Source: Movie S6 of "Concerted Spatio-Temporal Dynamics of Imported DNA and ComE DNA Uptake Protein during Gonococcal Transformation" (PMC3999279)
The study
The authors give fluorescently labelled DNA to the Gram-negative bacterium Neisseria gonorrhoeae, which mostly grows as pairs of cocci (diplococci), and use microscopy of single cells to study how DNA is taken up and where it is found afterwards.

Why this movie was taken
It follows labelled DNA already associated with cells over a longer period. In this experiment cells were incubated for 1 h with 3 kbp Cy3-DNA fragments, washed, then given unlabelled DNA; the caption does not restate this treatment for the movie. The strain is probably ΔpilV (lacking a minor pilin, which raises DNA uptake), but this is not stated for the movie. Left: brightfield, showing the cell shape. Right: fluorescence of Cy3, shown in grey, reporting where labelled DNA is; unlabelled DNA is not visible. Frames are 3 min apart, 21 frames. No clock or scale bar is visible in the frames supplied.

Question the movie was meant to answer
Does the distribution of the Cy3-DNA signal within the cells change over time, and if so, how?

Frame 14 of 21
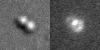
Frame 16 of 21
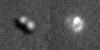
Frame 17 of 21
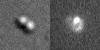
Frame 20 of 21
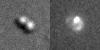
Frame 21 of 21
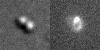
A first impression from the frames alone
After the step, the focus appears to lie outside the earlier ring and makes the DNA outline oval: possible bulge, bleb or surface-held DNA. Seen: through frame 13 the focus is part of a nearly round ring. From frame 15 it sits at one end of an oval and is clearly farther from the dim centre than the remaining rim, while the brightfield outline shows no matching change. Established: gonococci shed outer-membrane blebs, and such blebs can carry DNA. Inference: the focus may be DNA in a local periplasmic bulge or forming bleb, or bound outside near the cleft, instead of simply sliding along a uniform periplasm. Stored DNA might then be set aside or expelled. Clipping enlarges the focus, and fading of the opposite flank exaggerates the oval, so the geometry needs measurement.

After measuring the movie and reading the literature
DNA spot shifts to septum edge; no bulge resolved
In the one cell pair filmed, a bright spot of labelled DNA shifts along the wall between the two gonococci to its outer edge; it seems to stick out mainly because a blurred hollow shell shows its rim well inside its true surface, although a bulge too small for the microscope cannot be ruled out.

The tests that would decide this, a membrane stain, DNase and z-stacks, do not exist for this movie, and everything below rests on one cell pair and one event.

The first reader saw a bright spot of labelled DNA outside the ring of DNA in one gonococcus, and suggested a bulge, a bleb or surface-held DNA. The spot and its change of place are real. The protrusion is mostly how a blurred hollow cell looks.

Between frames 14 and 15 the spot moves, then stays in all seven remaining frames. Against the axis of the pair it shifts 4.2 px along the septal direction and less than 0.1 px along the long axis, while the cells barely move. It goes from the middle of the shared wall to its outer edge, having begun to drift that way in frames 11-14.

It is farther from the dim centre than the visible rim, about 5 px against 3.2-4.2 px. That comparison misleads: in the fitted model a shell of radius 4.9 px shows its crests at only 2.8-3.4 px. Against the shell fitted in the same frame, the spot is outside in 7 of 7 frames, by 0.5 px on average and 1.16 px in the last, which leans towards the first reader. Against shells fitted before the step it averages 0.24 px inside, with 1 of 5 fits putting it outside. With 2.2 px blur the sign is not determined. The fit recovered artificial spots 1-3 px outside, though those were made with the same model. A spot on the shell reproduces the oval of frames 15-17; frames 18-21 are slightly longer. A large bulge is therefore unlikely and a tiny one is untested.

What moved is also untested. Sliding in the periplasm fits, but a roll of the pair about its long axis would give the same path. The stable pattern elsewhere (r 0.98) argues against roll only weakly. That the DNA is periplasmic is inferred from the paper's other experiments, as no DNase step is described here.

None of five other movies shows a spot clearly off the envelope by a coarse test, but none repeats this treatment.

The authors plot this very cell in Fig. 11d, with an arrow where the focus moves, and write of movement of central foci. Their map of 3 kbp foci covers the septal line, and the late spot lies at or slightly beyond its dense part. DNA-containing gonococcal vesicles, and vesicle release at a division plane in another bacterium, are known, but nothing here shows either. I score the finding low: a published movement plus a projection effect.

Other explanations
1. The pair rolled about its long axis (a cause of the move compatible with the best explanation); about 0.3.
For: the path is perpendicular to the long axis; roll of a symmetric pair is invisible in brightfield.
Against: non-focus pixels keep their pattern across the step (r 0.98; control intervals 0.95-0.96) and the focus drifted this way over frames 11-14. The residual ring is nearly symmetric, so this is weak.

2. Bleb or local bulge below the blur; about 0.1.
For: 7 of 7 same-frame offsets positive, rising slightly; gonococci make DNA-containing vesicles.
Against: pre-step shells give a mean of -0.24 px; 0 of 7 frames reach 2 px; no brightfield change and no detachment over 18 min.

3. DNA outside the cell near the cleft; about 0.08.
For: no DNase step is described for this time lapse.
Against: cells were washed; it would need release from mid-septum and rebinding, and no free signal is seen at 3 min intervals.

4. Old focus lost and a new one formed within 3 min; about 0.1.
For: no intermediate position; scaled gain at the new site (3732) exceeds loss at the old (-1080), though display scaling and overlapping masks make this weak.
Against: a single main focus before and after, and prior drift towards the new site.

5. Drift or registration; under 0.02.

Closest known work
Nearest: PMC3999279 (source, opened): same cell and same step, read as movement of a central focus. Left over: the path along the septal direction and the distance from the envelope are not measured there; these are descriptive additions from 1 cell.
PMC3879209 (opened passages): Vibrio cholerae ComEA is mobile in the periplasm and forms foci with imported DNA. Same kind of focus, other species, no septal slide in the passages read.
PMC4291224 (opened passages): gonococcal vesicles contain DNA. Makes a DNA bleb possible, but concerns isolated vesicles, not imported labelled DNA.
PMC7901474 (opened passages): Dinoroseobacter releases DNA-containing vesicles at the division plane by time lapse. Similar site, but chromosomal DNA and visible vesicles, which this movie does not show.

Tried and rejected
A Gaussian-ring fit was unstable (frames 8, 12, 13 hit bounds) and gave late focus/radius ratios of 1.03-1.20, which also lean outward; it was replaced by a blurred-shell fit. The first drift script failed. Two-circle prediction of the cleft vertex missed by 1.7-4.8 px, so I do not claim the focus is at the vertex. Intensity bookkeeping was rejected: every frame peaks at 255 and displayed background rises from 35 to about 74, indicating frame-by-frame scaling. The local-centroid and fitted focus differ by up to about 1 px after the step, as the ring pulls the centroid inward. Roll could not be excluded.

